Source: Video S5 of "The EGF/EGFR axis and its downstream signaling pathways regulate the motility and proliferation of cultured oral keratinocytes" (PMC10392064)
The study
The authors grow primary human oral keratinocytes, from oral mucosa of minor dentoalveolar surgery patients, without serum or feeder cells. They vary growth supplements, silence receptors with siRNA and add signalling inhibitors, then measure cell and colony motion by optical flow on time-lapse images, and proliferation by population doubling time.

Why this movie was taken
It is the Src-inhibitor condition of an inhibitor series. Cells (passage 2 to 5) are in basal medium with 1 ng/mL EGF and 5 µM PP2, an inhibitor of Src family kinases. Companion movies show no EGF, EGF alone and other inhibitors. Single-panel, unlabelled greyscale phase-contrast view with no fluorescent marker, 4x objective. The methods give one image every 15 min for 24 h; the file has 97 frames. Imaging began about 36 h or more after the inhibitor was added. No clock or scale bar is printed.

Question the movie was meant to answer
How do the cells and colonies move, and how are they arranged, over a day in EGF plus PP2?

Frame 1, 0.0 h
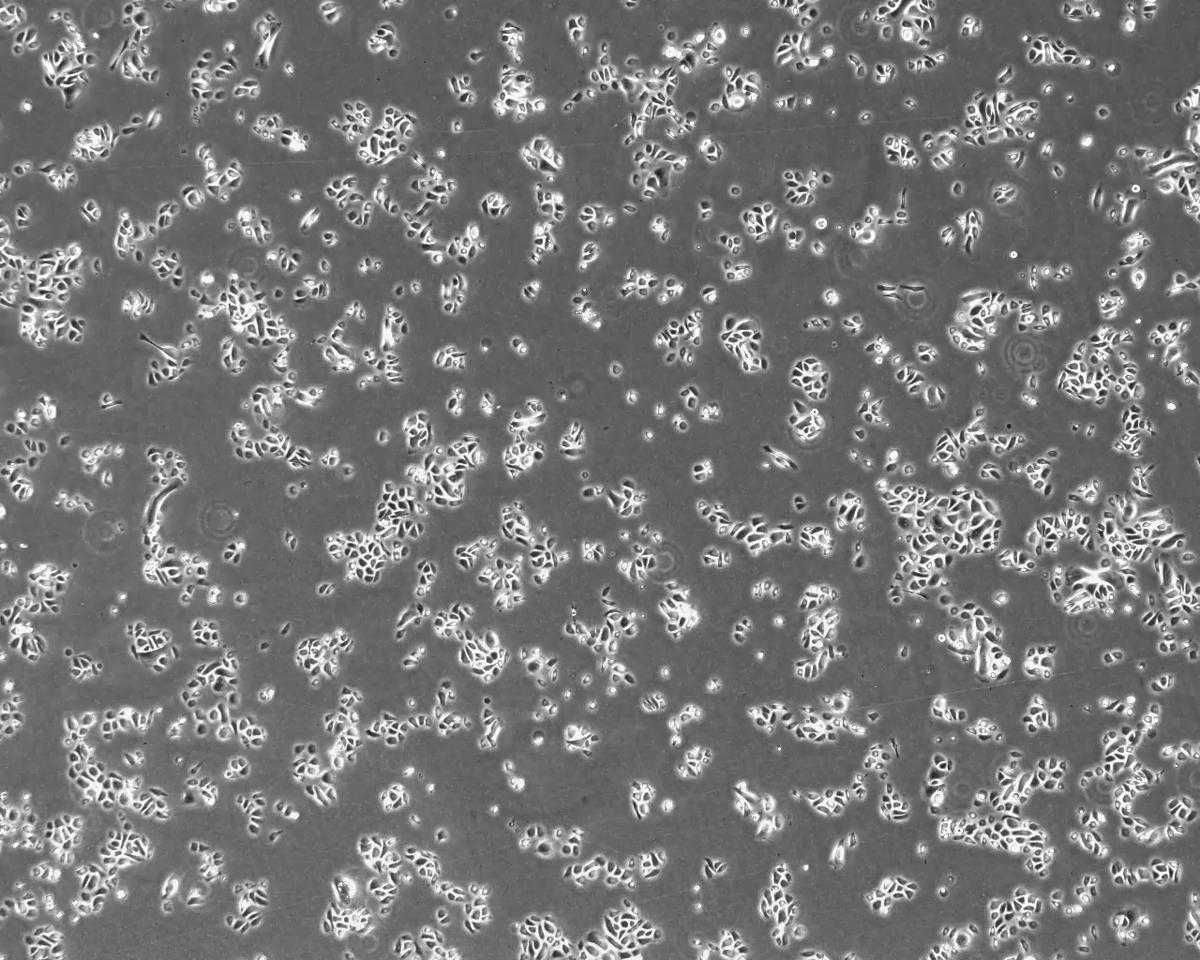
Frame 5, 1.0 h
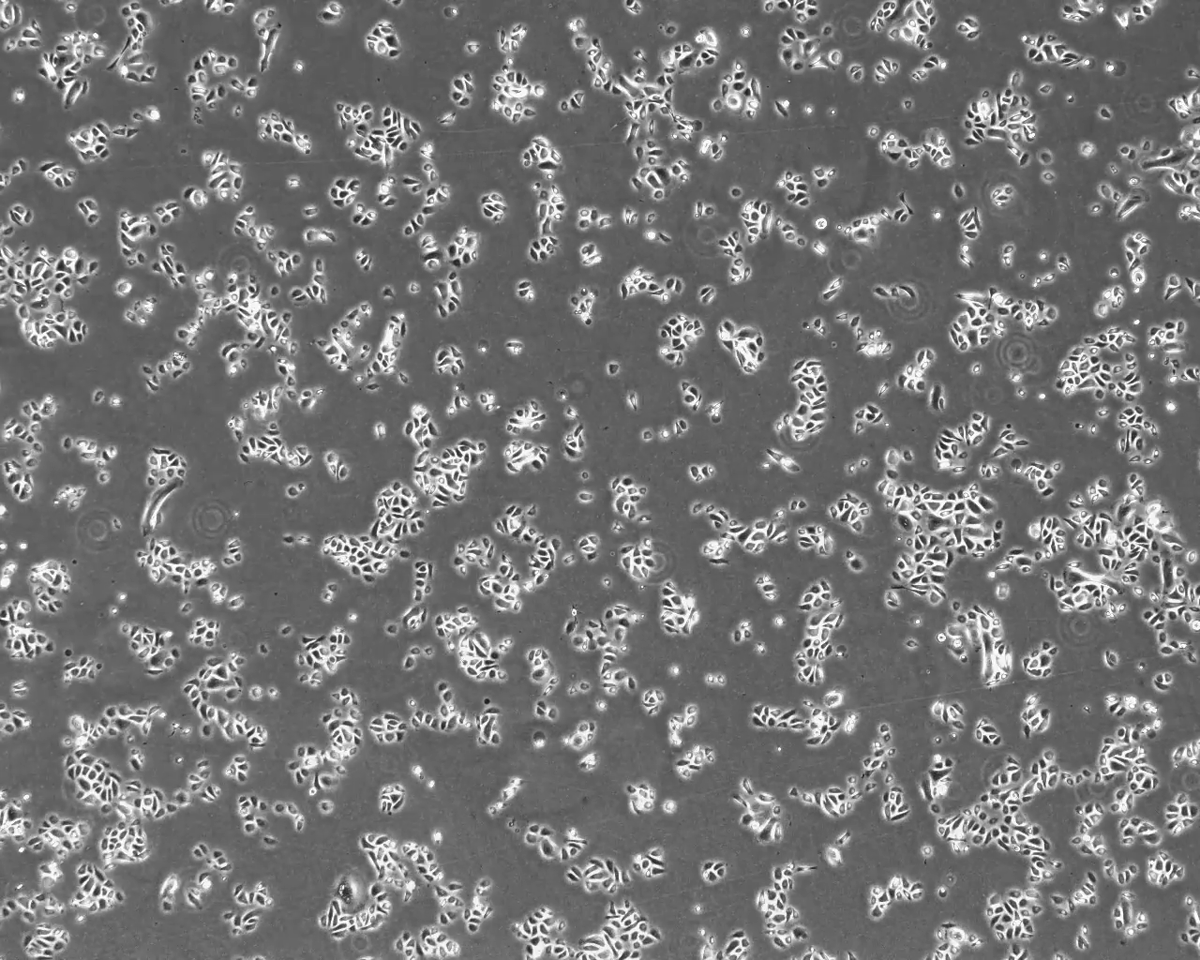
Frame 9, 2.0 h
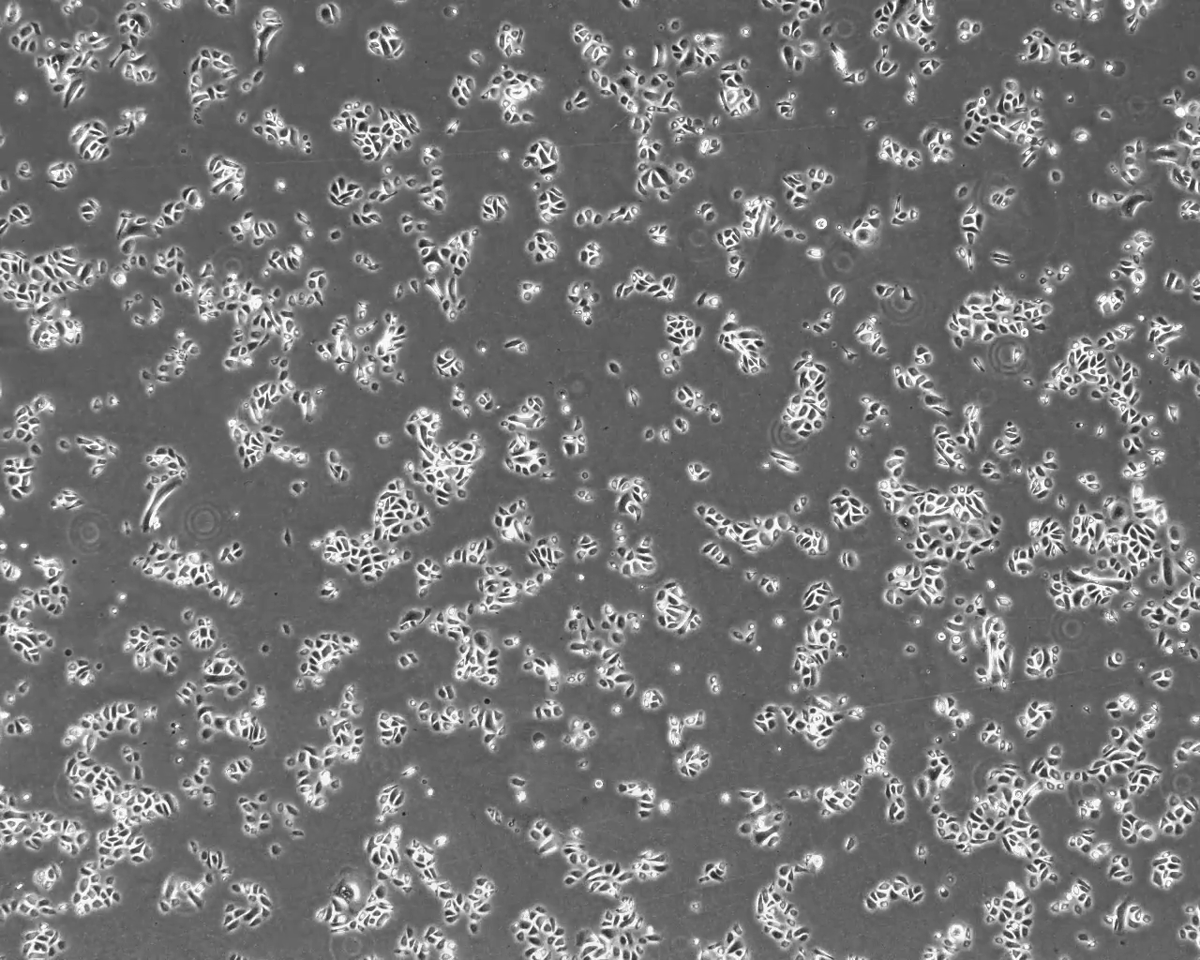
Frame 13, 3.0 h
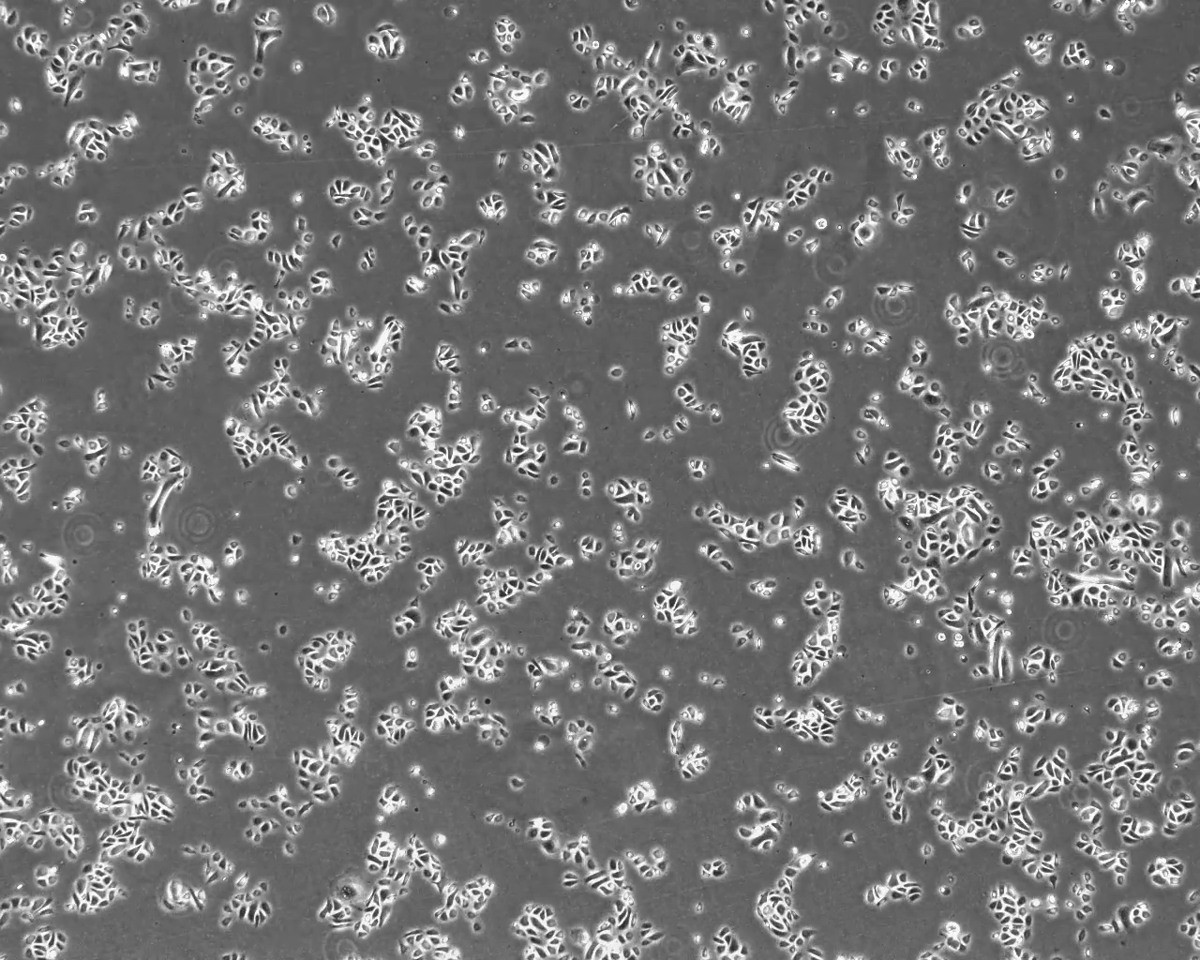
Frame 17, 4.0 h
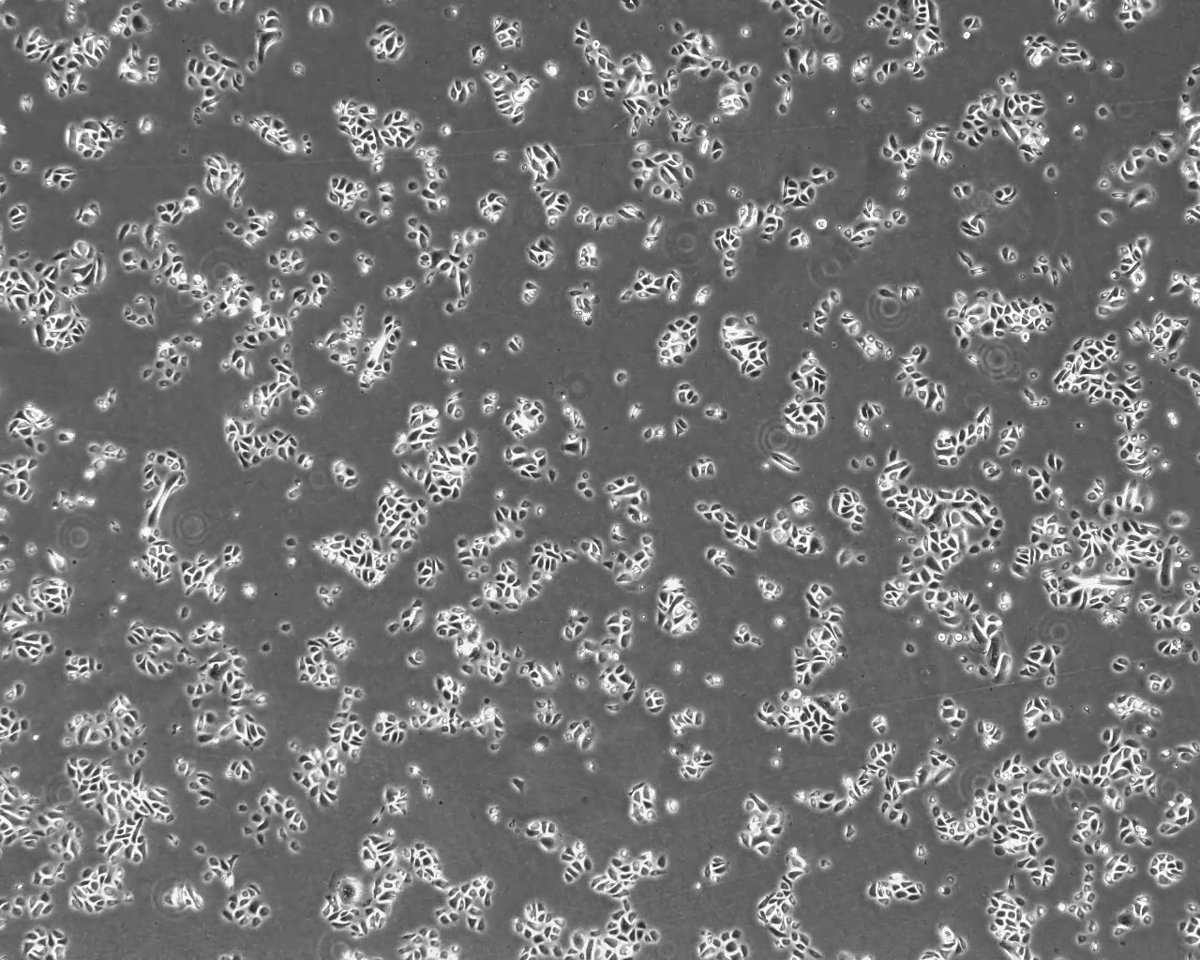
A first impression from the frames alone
The same links break and re-form at the same places, as if islands were tied to a remembered site. The column and the island below it join by about 5 h, part by 6.2 h, rejoin by about 7 h, part by 11.5 h, rejoin by about 17.5 h, part by about 21.8 h and look in contact again at 24 h. The strand to the long-celled group also fails and returns. Many islands keep recognisable positions and even outlines, such as the forked group in the lower right. Proximity could explain this, but random crawling should also make new partners and let islands drift. Keratinocytes are known to deposit laminin-332, so a guess is that matrix footprints pin cells to old tracks and guide them back across bare gaps.

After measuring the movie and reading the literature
Slow oral keratinocytes return to ground already used
Oral keratinocytes under the Src inhibitor PP2 tend to turn back and re-enter ground they have already used, which keeps islands in place for a day, but isolated cells do the same with the EGF receptor blocked, and the cause is untested.

What cannot be decided comes first. No matrix is stained, and the one pixel test that would separate a footprint in the dish from a tether in the cell, preference for ground left by another island, has three entries in PP2. Laminin-332 remains a guess.

The reader's named links are the weaker half. The column and the island below it start 17 px apart, touch, part, and are bridged from 4 h on; later partings are slits narrower than a cell, seen by eye. The strand fails twice and then holds. Neighbours that barely move would do this without memory.

The general claim, that cells stay tied to sites, holds. The stage is steady. The map of occupied ground correlates 0.64 with itself after 24 h in PP2, against 0.13-0.42 in five companion films. Within the same island, at matched distance and density, ground left more than 4 h ago is re-entered with odds ratio 4.5-6.8 over never-visited ground; other films give 1.1-2.95.

Would a memoryless crawler do the same? For isolated objects, no. Walks built from each object's own steps, among its real neighbours, give a re-entry ratio of 1.1-1.2; the 126 PP2 tracks give 3.3-6.5. Their 4 h displacements also reverse (-0.40 to -0.46, simulated -0.04 to -0.08), and 94 of 126 reverse over 2 h. This does not cover shape recoil in large cohesive islands, which was not simulated.

The result is not specific to Src inhibition. PD168393 gives 5.5-6.9 in 158 tracks and reverses more at 2 h; no EGF and LY294002 give 2.4-3.4; only U0126 shows no re-entry excess, in 10 tracks, though 7 of those 10 reverse by count. PP2 and PD168393 both lower p-EGFR and p-Src and both raise E-cadherin, so pathway, adhesion and slow speed cannot be separated with one field each. What is strongest in PP2 is the whole-field site keeping, and PP2 is also the slowest condition plotted in Fig. 5.

A footprint is my favoured account at 0.45: longer-used ground is re-entered more, and ground first entered during the film also attracts. Tethers and patchy dishes remain open.

The paper plots mean speed, doubling time and blots (Figs 4-6, S1-S3), not return to old ground. Self-attracting walks on footprints are known in MDCK and Caco2 cells (PMC8257581). I rate this a probable new case of a known kind.

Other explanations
1. Cell-autonomous tether (about 0.3): persistent adhesions, retraction fibres, or cohesion pulling an island back to its resting shape. FOR: strong in the two conditions with raised E-cadherin, PD168393 1.36 and PP2 1.26 vs EGF 0.73 (Fig. 6A). AGAINST: the smallest objects, with least shape to recoil to, show the largest re-entry ratio (6.45 vs 1.24 simulated); preference outlasts 8 h. The simulation treats an object as a rigid disk, so shape recoil in islands is not excluded.
2. Pre-existing adhesive patches in the dish (about 0.15). FOR: 0.70 above; late-entered ground may simply be good ground. AGAINST: EGF and U0126 cells cover 97-98 % of their fields, but in different wells.
3. Proximity and slowness alone. Enough for the named links, whose later gaps are under a cell width, and for the small drift of the largest islands. Not enough for re-entry and reversal of isolated objects.
4. Mixing of active and quiet edges. Reduced by same-island strata and by simulation from each track's own steps; remains for the big islands.
5. Selection of isolated, trackable objects. Copied in the simulation by rejecting paths that touch neighbours; whole-field tests do not depend on it.
6. Drift, splicing, debris: rejected (objects that never moved left out).

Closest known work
Nearest: PMC8257581 (d'Alessandro et al. 2021; opened, passages). MDCK and Caco2 cells leave long-lived footprints that include fibronectin and laminin, and make self-attracting, subdiffusive walks in 1D and 2D. Same: reversal and preference for own ground. Differs: isolated cells of other types, and conditioning experiments that prove a substrate cause. Left as new: the pattern in oral keratinocytes, in islands as well as isolated cells, and its variation across EGFR-pathway inhibitors.
PMC3341393 (Kariya et al. 2012; opened, passages): keratinocyte laminin-332 matrix gives tight adhesion and suppresses migration. Same: candidate material. Differs: no return-to-site measure or PP2 in the passages read.
PMC13743076 (abstract opening only): oscillatory keratinocyte migration on microporous membranes; external confinement.
PMC10392064 (source, opened): speed and colony growth, no site memory.

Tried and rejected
Src-specific reading, made in my first version: withdrawn, because PD168393 gives equal or stronger re-entry and 2 h reversal. U0126 as a clean free-motion control for turning: weakened, 7 of 10 tracks reverse by count although the pooled value is +0.49; its re-entry result stands. Displacement shortfall as proof of confinement: rejected, U0126 shows it too. Long-lag displacement plateaus: not used, only stable tracks survive. Link gaps: masks cannot resolve slits below about 7 px. Two runs gave no output, probably timeouts, redone in checks. Foreign-ground test: too few PP2 events. Dwell analysis finished only for PP2 and no EGF. Not run: a simulation of deformable cohesive islands without memory; single-cell tracking inside islands; LLL12 movie.

